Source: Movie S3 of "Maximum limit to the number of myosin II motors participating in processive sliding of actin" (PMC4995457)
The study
The authors use an in vitro motility assay with purified chicken pectoralis muscle proteins. Heavy meromyosin (HMM, a motor fragment of myosin II) is fixed on a nitrocellulose-coated coverslip, fluorescent actin filaments are bound to it, and ATP is added. They vary HMM density and ATP concentration and examine filament length and movement.

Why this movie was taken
It is an example of one assay condition, probably 100 µg/ml HMM and 2 mM ATP (if the file order is different, 0.025 mM ATP). There are no cells. The bright rods are actin filaments labelled with TRITC-phalloidin; HMM is not labelled and cannot be seen. Single greyscale panel, widefield fluorescence, 60X objective, 30 °C. Slides were incubated for five minutes with ATP before recording. Acquired at 20 frames per second; 200 frames, about 10 s. No clock or scale bar in the frames.

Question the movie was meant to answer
At this HMM density and ATP concentration, how long are the filaments, and how does each behave over time?

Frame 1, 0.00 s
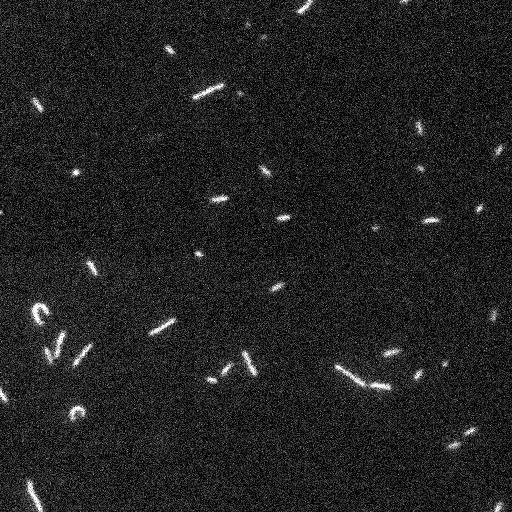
This is a stripped-down muscle motor. HMM, the two-headed motor fragment of myosin II, is fixed to the coverslip and unseen; the visible parts are actin filaments, labelled and stabilised by TRITC-phalloidin. As known from other work, each head binds actin, swings its lever arm as it releases phosphate and ADP, then lets go when new ATP binds. Because actin is polar and the heads pull toward its barbed end, a filament should glide with its pointed end leading. Many heads share each filament, so HMM density and ATP together set how many pull, hold or drag at once. The experiment asks how that balance affects filament length and movement.

After five minutes in ATP, the actin is a sparse population of separate, mostly short, straight rods, with a few longer filaments and some fragments so short they appear as dots. Motor forces may already have broken longer filaments, but without a pre-ATP frame I can't tell. Two filaments are bent into tight hooks. Actin is too stiff for thermal motion to easily curl such short lengths, so HMM is probably bending them, perhaps by pushing against a held segment or steering the leading tip. Two rods lying nearly end to end could be a recent break or a chance meeting. One frame cannot show which filaments are gliding.

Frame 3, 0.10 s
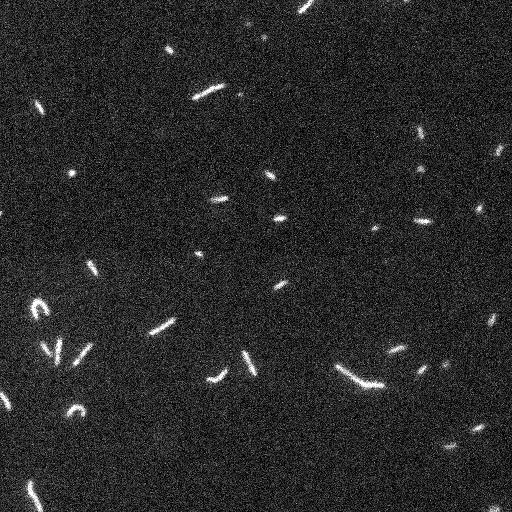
HMM is driving some actin filaments along the surface while others are held. Several short rods slide roughly a quarter to two-fifths of their length along their own axes in 0.1 s, and neighbours travel in opposite directions, including the pair beneath the larger hook. Flow would carry them all one way, so myosin pulling along each filament's own polarity fits better. Several longer rods, and some short ones and dots, stay put, so length alone does not decide. Held filaments probably have heads that fail to release, such as damaged ones.

The two nearly end-to-end rods now look like a meeting, not a fresh break: the shorter glides into the stationary longer one and closes the gap by 0.05 s. A second pair closes up similarly by 0.10 s. Contact or slight overlap explains these shapes without annealing. The smaller hook opens as one arm spreads outward, so its bend is not fixed.

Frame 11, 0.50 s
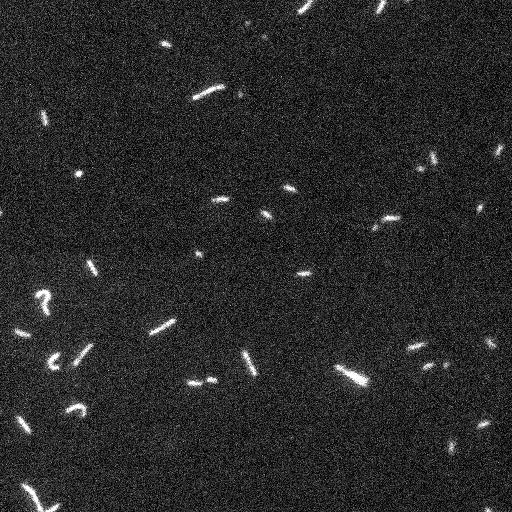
HMM keeps the mobile short filaments sliding, some by one to two body lengths in 0.4 s, while several long and a few short rods stay put. Beneath the larger hook, a straight rod first glides away from it, then its front bends sharply from about 0.35 s, making a C. In the larger hook, one arm draws up while the other end barely moves, and the filament between kinks into a question mark. Both shapes fit heads driving the rear toward a front that is stuck or slowed, so the actin buckles. For the C, a steered leading tip remains possible. Neither filament breaks.

The two contacts are crossings, not joinings. One short rod glides across a nearly still fragment and emerges as a separate rod of similar length. The other lies over the held long filament, brightening the shared stretch. Fragments therefore need not be fresh breaks. One faint rod blurs to a haze at about 0.15–0.30 s, then sharpens nearby at a steep new angle. It probably lifted out of focus while a few heads still held it, so grip on short filaments can fail briefly.

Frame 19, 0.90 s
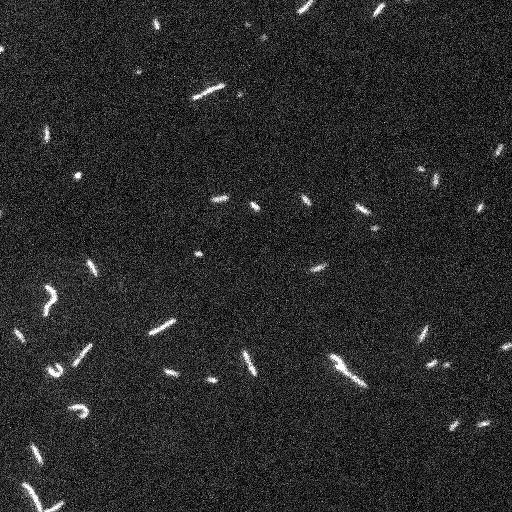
HMM keeps propelling the mobile filaments, and the crossed pair now separates. The short rider slides along the held long filament to its other end, where its tip forks away by 0.85 s. The underlying filament stays put, so heads can drive one filament while its neighbour remains held. This also strengthens the reading of overlap without joining.

The C winds into a tight, almost closed curl. Its front creeps about a third of a filament length along the bend while its rear sweeps further round behind it. A slowed front being overrun by its own rear fits, and because the front does advance, tight circling is at least as likely as a tip pinned to one spot. The question mark opens into a wave: its upper arm advances while its lower end remains anchored, so the buckle is shifting, and still no break is visible.

Several short gliders turn sharply, probably because few heads steer each leading tip. A faint fragment appears from about 0.75 s, first as a haze and then as a sharp dot, with no nearby parent; it probably landed from solution.

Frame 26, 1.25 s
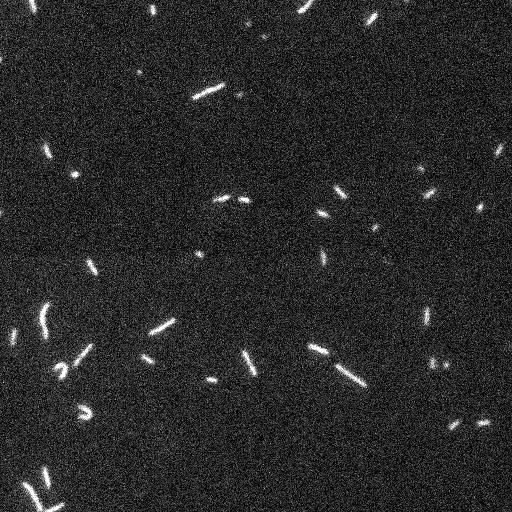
HMM frees two buckled filaments whose fronts had stalled. The rider's leading tip makes little headway until 1.00 s while the filament behind it arches; by 1.10 s the tip has jumped forward and the filament is straight, gliding clear of the held one. The wave does the same: its lower end stays put until about 1.00 s, then advances as the bend opens into a shallow arc. Probably a few slow-to-release heads held each tip while others pushed from behind, and letting go freed the stored bending. Neither filament visibly fragments, so here buckling ends in release rather than shortening.

The tight curl turns almost on the spot, its open side swinging round as both ends move in the same sense along the loop. Its front has now travelled about halfway round, so HMM is driving the filament in a slow, tight circle rather than winding it about a fixed tip. The other hook draws its long arm in around its bend. Nearby, two short rods glide past each other in opposite directions, while a faint rod pivots through a large angle with little travel, probably on few heads.

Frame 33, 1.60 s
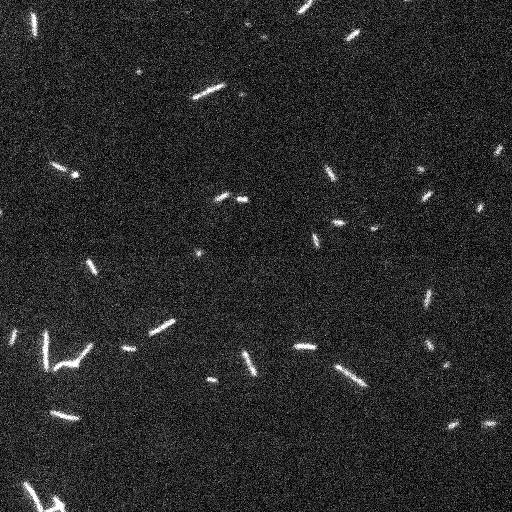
HMM draws one hooked filament around a hairpin while the curled one loses its mobility at one end. In the lower hook, one arm lengthens as the other shortens through a bend that stays nearly in place until 1.40 s. By 1.50 s the filament is straight and gliding away, so motors thread it around a turn, probably first set by its leading tip, without visible breakage.

The tight curl stops circling. From about 1.25 s its inner end stays within a small spot while the other swings outward, reaching the held rod by 1.50 s, and the filament flattens into an arch. One end is therefore probably tethered for now. Heads could be pulling the free end outward, or releasing it so stored bending recoils. The held rod does not shift, and the bright junction could be simple overlap.

The freed wave straightens and advances nearly its own length, so its release was lasting. The former rider, by contrast, glides on only until about 1.50 s and then stops, so release from one snag does not prevent capture by another.

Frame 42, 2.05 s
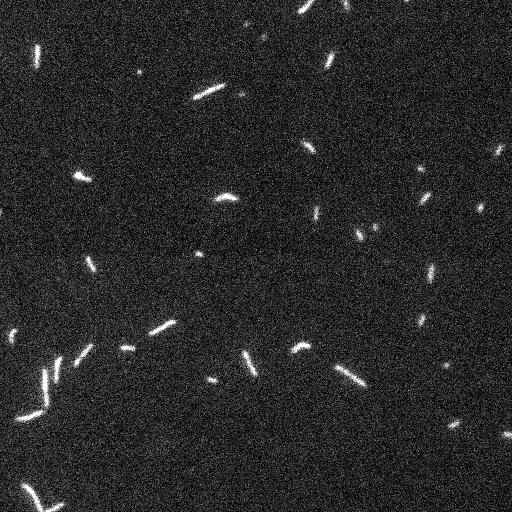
HMM drives the former tight curl off the held rod. From 1.70 s its far tip turns and leads away, the trailing end slips off the rod by about 1.80–1.90 s, and by 2.05 s the filament is nearly straight and gliding. The leading tip is the end that had stayed in place since about 1.25 s, so this last hold was at the front, and the rear had been swung out or relaxed behind it until those heads let go. The held rod keeps its place and length, so the junction was overlap, and no break is visible.

Elsewhere, a short rod runs onto a nearly still bright dot and by 2.05 s protrudes from its far side, while another moves slowly into a stationary neighbour until the two resemble one arched filament, which must not be read as annealing. The former rider stays where it stopped and bows from about 1.85 s, as expected if active heads push against a held stretch. The same long rods remain held, whereas one similarly long filament glides about its own length, suggesting that local attachments, more than length, determine mobility.

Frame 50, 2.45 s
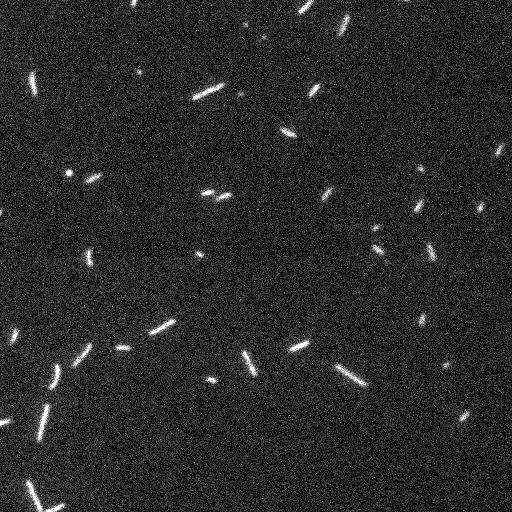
HMM pulls the merged pair apart, confirming that the apparent arched filament was two overlapping filaments, not an annealed one. They stack into a compact bright patch at 2.20–2.25 s, then separate into two rods by 2.40 s. The fainter, shorter rod that had slid in emerges on the far side, while the brighter one, still since the start, has hardly moved. The bright dot and the short rod that ran onto it also part by 2.20 s. The rod had glided in from the opposite side, and both leave with the brightness they brought, so this was a crossing and nothing was severed.

Near the field's edge, a long filament glides about one body length, while similarly long rods stay fixed, again pointing to local attachments. Ahead of it, another slides out of view, so its loss is not detachment. A small bent filament straightens with almost no travel, probably as stored bending relaxes while it remains tethered. One faint short rod swings sharply by 2.25 s, then partly back while advancing, as expected if few heads guide it.

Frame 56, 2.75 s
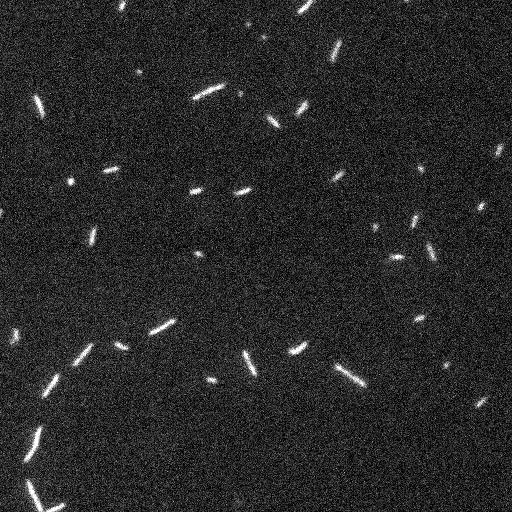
HMM now drives the two rods of the separated pair in opposite directions. The one that had been still since the start of the recording begins to glide at about 2.45 s, and soon moves faster than the rod that crossed it, so a held filament can be freed. One broken filament would have a single polarity along its length, so opposed gliding further supports two overlapping filaments. The short rod that crossed the bright dot also glides on, while the dot only jitters.

Most mobile rods cover roughly similar distances despite different lengths, as expected if the motor cycle, more than head number, sets the speed of unhindered filaments. Several long rods still stay fixed, so drag is probably local. The long glider's leading tip turns and its body curves after it, while the filament behind it straightens as it advances.

The former rider, halted since about 1.50 s, buckles again from about 2.65 s: one end folds into a short hook, probably because heads push against a held segment. Elsewhere, a faint short rod pivots from steep to shallow with little travel, as expected for a point tether. No break is visible.

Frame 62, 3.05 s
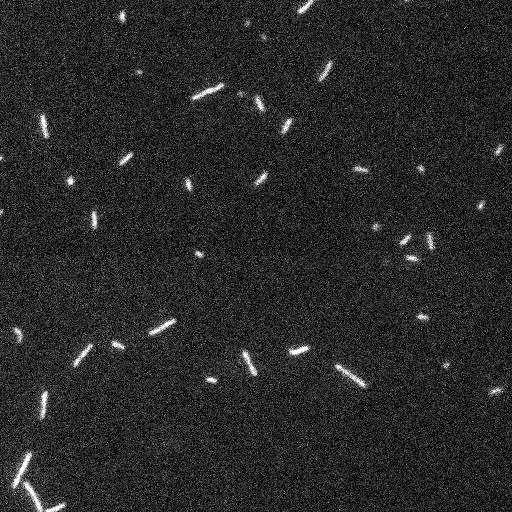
HMM keeps propelling the mobile filaments while the long held rods stay put. Two short rods converge and then pass in opposite directions without joining, and most unhindered rods again cover similar distances, the long glider slightly more. Length therefore still does not decide which filaments move.

Steering happens at the front: one short rod turns from nearly horizontal to steep with little travel, probably because few heads guide its leading tip. The filament behind the long glider curves at its front by 2.85–2.90 s, then straightens as its rear follows, so this bend is a turn rather than a stall.

The buckled rod loses its hook by 3.00 s: its far end swings into line while the folded end stays put, probably as stored bending relaxes around a tether. The small bent filament near the edge hooks again without travelling, so its earlier straightening was temporary; heads probably still push against its tether. Neither visibly breaks, so bending remains reversible here.

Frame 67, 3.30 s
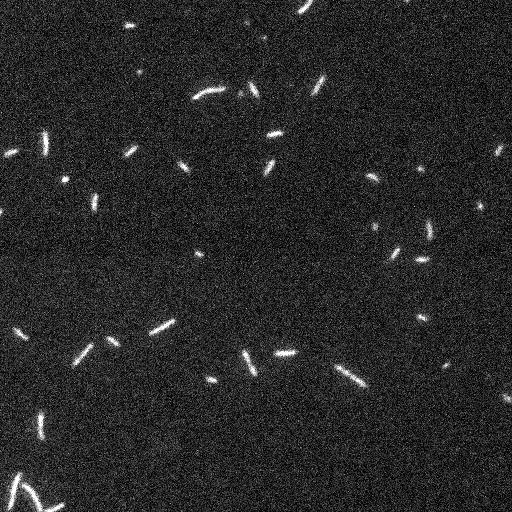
HMM frees another stalled filament: the former rider, halted since about 1.50 s, straightens and glides off from about 3.05 s. A hold of some 1.5 s can therefore end by itself. Other mobile filaments keep sliding at net rates that differ about twofold, while several long and some very short ones remain held.

One short rod shows how loosely a filament can be attached. Its leading end stays nearly in place while its rear swings round by 3.15 s, and the rod then glides along its new axis. A swing this much faster than its gliding suggests that the rear was briefly free and only a few heads held the front, with thermal motion or released strain turning it. Another small filament collapses to a compact spot at 3.20 s and re-extends in a new direction, probably a tight turn rather than breakage and repair.

The small hooked filament snaps straight by 3.15 s with one end fixed, so the tether outlasts each bend. Meanwhile, a nearly stationary long rod bows into an arch from about 3.20 s, its ends hardly moving. Heads probably strain it locally between tethers. No filament visibly severs.

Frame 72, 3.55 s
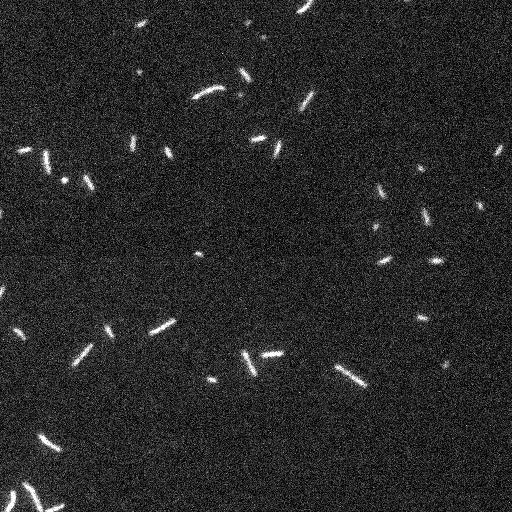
HMM keeps the mobile filaments gliding while the same long rods stay held, and steering again depends on how much filament the heads grip. The filament behind the long glider turns like a train: its front bends sideways by 3.40 s, the rear follows the same path, and it is nearly straight on the new axis by 3.55 s. Heads along its length probably prevent sideways slip. Several shorter rods instead reorient almost as a whole, including one that swings from oblique to near vertical between 3.40 and 3.45 s, as expected with fewer attachments.

Among the gliders, travel differs about twofold with only a weak relation to length, so local drag probably contributes.

The held rod that began bowing keeps its arch with both ends nearly fixed, so the strain between its probable tethers has not been released. The long glider looks shorter only because it is leaving the field. No break is visible.

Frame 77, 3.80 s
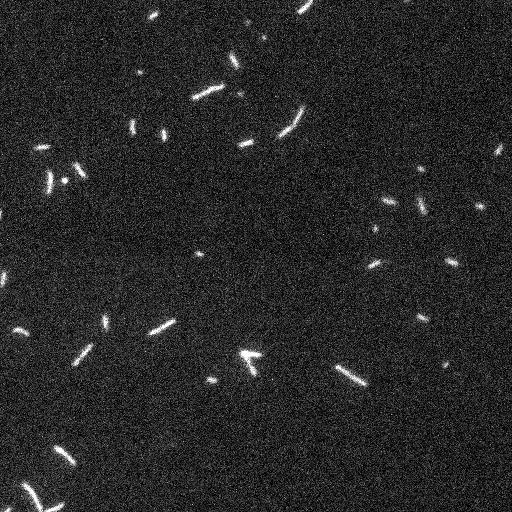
HMM brings two more pairs of filaments into contact without visibly joining them. One short rod glides into the end of a held rod by 3.65 s, and by 3.80 s its tip pokes just past it. The held rod keeps its position, and the bright corner of this V is where the filaments overlap. The other pair approach from opposite directions and touch end to end at 3.80 s, looking like one bent filament. Opposite travel implies opposite polarities, so this is probably another passing encounter.

The bowed held rod straightens by 3.70 s with its ends nearly fixed, so its strain is relieved without freeing or breaking it. Heads within the arch probably let go while the tethers held. The small tethered filament near the edge arches again from about 3.70 s, suggesting repeated loading and release. Elsewhere, a faint short rod pivots from steep to nearly flat as it advances, consistent with few heads guiding it.

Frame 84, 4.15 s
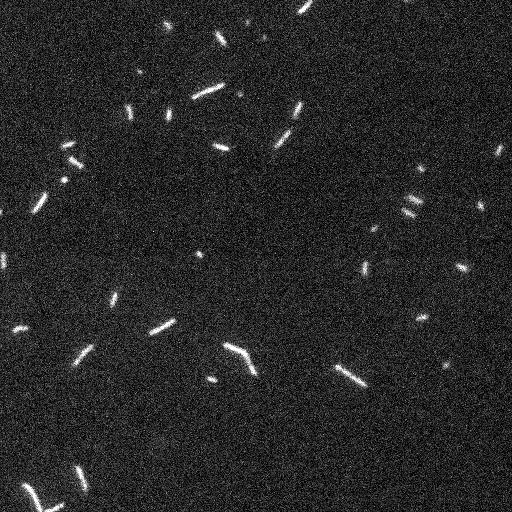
HMM slides two of the earlier contacts past each other, confirming that they were not joins. The pair touching end to end stack into one bright patch at 3.90 s, then emerge as two rods by 4.10 s. The longer one is now on the opposite side, as expected if each carried on along its own polarity rather than recoiling. In the V, the short rod glides across the held rod's end until most of it lies beyond, making a chevron. The held rod keeps its place, so the heads under the rider are not slowed much by that crossing.

A curved filament near the corner advances about one body length and straightens, its rear reaching where its front had been, so heads again guide it along a track. Several mobile rods of different lengths travel similar distances, but others lag more than twofold, probably from local drag.

The small tethered filament loses its arch by 4.05 s without leaving, another relaxation around its tether. One faint short rod pivots in place. No break is visible.

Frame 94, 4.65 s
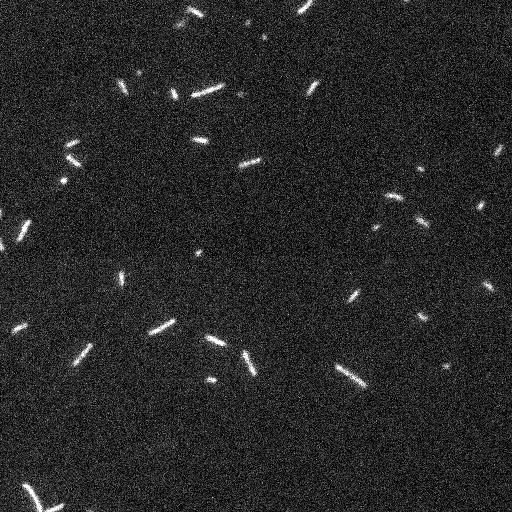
HMM completes the last crossing: the rider clears the held rod by about 4.30 s and glides away, leaving that rod in place with its full length. The chevron was therefore overlap, and the held rod's attachments, not the contact, keep it there. The pair that had stacked also diverge as two intact filaments. The longer one curves from steep to shallow with its rear following its front, so heads along it again hold it to a path.

Two rods lying side by side slide past in opposite directions, as expected if neighbouring heads drive each by its own polarity. Travel among unhindered rods still varies about twofold, and the longer one of the diverging pair goes farther, so more heads do not mean slower gliding here. Several very short fragments instead rotate with little travel, and one short glider blurs at 4.65 s without losing its total brightness, probably lifting slightly off the surface as few heads hold it.

The long rods remain held. The curved filament near the corner glides out of view, so its loss is not detachment. No break is visible.

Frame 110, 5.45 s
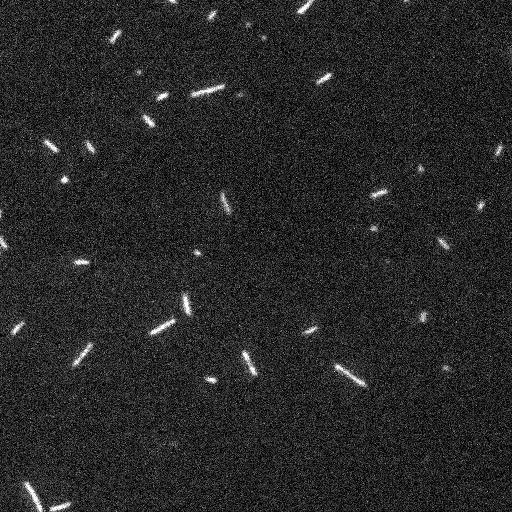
HMM carries two filaments around sharp turns as they glide. The longer partner of the former stacked pair swings from shallow through vertical to the opposite tilt, its body curving until it straightens by 5.45 s. Its front keeps advancing, so this looks like steering rather than a stall. The other, the rider that left the chevron, approaches the end of another held rod, turns steeply from about 5.05 s and clears it. The bend could be contact or chance steering by a few heads.

Beside the corner filament, a rod held in place since about 0.5 s begins to slide away from about 5.35 s, so even a hold of nearly five seconds can end. At the field's edge, a filament slides over a held one and out of view by 5.45 s, leaving the held one behind: again a crossing. The two side-by-side rods keep separating.

Gliders differ nearly threefold in travel, even among short ones, suggesting local drag or pauses. One long held rod bows briefly near 5.20 s, then straightens in place, so its tethers probably hold while heads between them strain and release it. A tiny fragment pivots without travelling. No break is visible.

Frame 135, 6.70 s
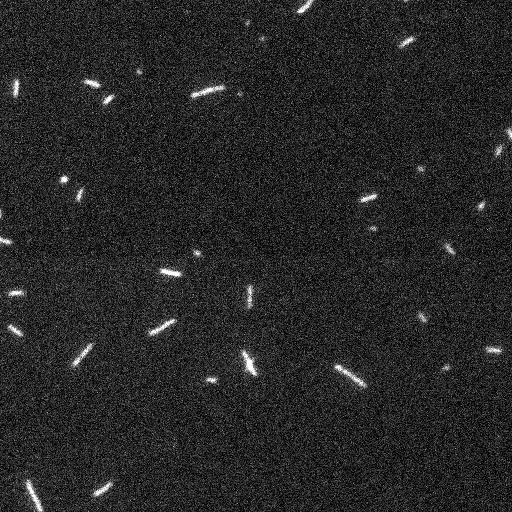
HMM's grip on individual filaments changes over time: a mobile filament becomes held again. The chevron rider that cleared the second held rod slows by about 5.85 s, hooks at its front by 6.10 s, then straightens nearly horizontal as its rear swings round. From 6.30 to 6.70 s it barely moves. It is the same filament that stalled at 0.90 s and again from 1.50 to 3.05 s, so "held" is a state entered and left, probably when slow-releasing heads catch a passing filament. Similarly, the rod just freed beside the corner filament stalls from about 5.85 s and arches at 6.10 s, then straightens and advances again by 6.70 s. Probably the same kind of snag let go.

Two short rods travelling the same way merge into one bright shape at 6.30 s, fork at 6.50 s and part by 6.70 s, so this was overlap. Another short rod now lies over a held rod, its exit not yet seen. The held filament in the corner bows, straightens and bows again without leaving, fitting repeated loading between tethers. No break is visible.

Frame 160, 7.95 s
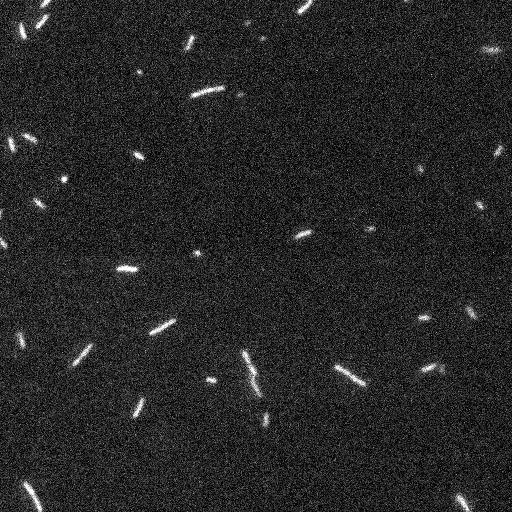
HMM drives two filaments in turn over the same held rod. The rider from the last note forks at the lower end by 6.90 s and emerges as a separate short rod by 7.30 s. A second rod then runs into the upper end, stacks over it, and by 7.95 s mostly protrudes below, mimicking one long wavy filament. The held rod keeps its place throughout, so this remains overlap. Another glider likewise crosses a tethered dot and leaves it behind.

The slow, nearly horizontal rod, the one caught earlier, creeps about one and a half body lengths in uneven steps. Its hold was therefore temporary, probably as heads intermittently let go.

At the field's edge, a bright bent shape enters, opens into a V at 7.75 s and becomes two rods by 7.95 s. Separating overlap is likely, but its start was out of view, so breakage at the bend cannot be excluded. Elsewhere, short gliders turn sharply, while the long held rods stay put and the corner filament bows again.

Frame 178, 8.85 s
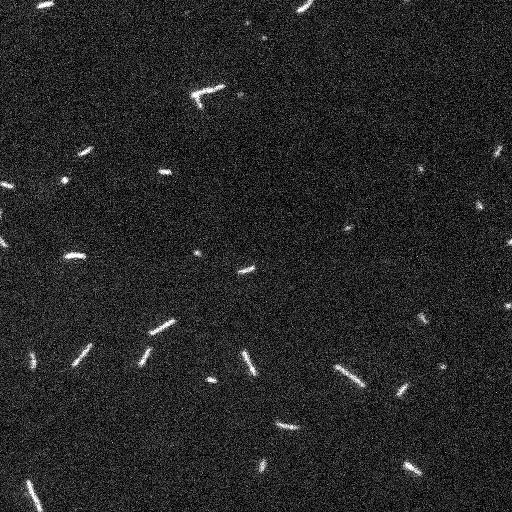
HMM loosens its grip on several small filaments. A short glider advances and turns beside the bright immobile dot until 8.55 s, then is only a diffuse haze at 8.70 s, barely detectable though not wholly gone by 8.85 s. A tiny stationary fragment near the bowed held rod, there since it landed near 0.9 s, blurs, sharpens once and is lost by about 8.60 s. Blurring before loss fits drifting out of focus into solution better than bleaching or severing, as expected where few heads grip a short filament; the long rods stay attached. The small filament that had arched on a tether near the edge shifts about its own length between 8.0 and 8.8 s, so that tether has also given way.

The rider separates from its held rod by 8.10 s, confirming overlap, then glides on and curves to nearly horizontal. Another short rod reaches the end of a second held rod by 8.55 s, making a V, and protrudes beyond it by 8.85 s, so a further crossing is under way.

The formerly caught rod now travels nearly two body lengths, pausing only around 8.40–8.60 s, so its hold has largely released.

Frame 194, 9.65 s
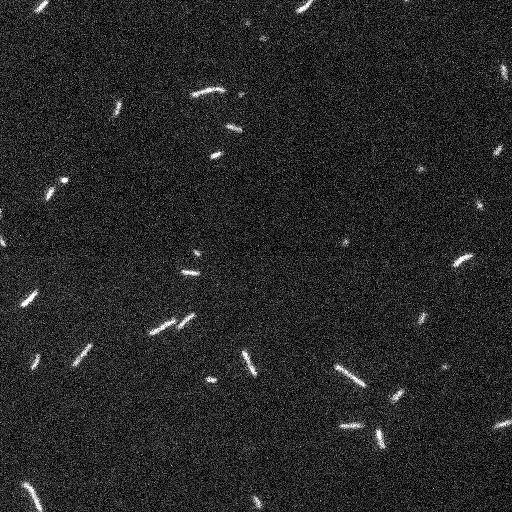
HMM probably recaptures a filament that had almost left the surface. The haze beside the immobile dot persists, brightens from about 9.10 s and sharpens into a short rod by 9.65 s, with about the brightness the lost glider had. Staying so local suggests a filament lifted out of focus but perhaps still held at one point, until more heads bound it; a different filament landing cannot be excluded. Loss of grip can therefore be brief.

The rider in the V leaves its held rod intact by 9.00 s, confirming another crossing. Below, a short rod bends at its front, runs alongside a long held rod from about 9.25 s and emerges past its end by 9.65 s without joining, perhaps guided by contact or only chance steering. Another glider turns steeply, its front bending first.

The long rods remain held; the upper one arches strongly at about 9.2–9.5 s with its ends in place, and the corner filament hooks again. Motion, holding and detachment thus coexist at one HMM density, and no break is visible.

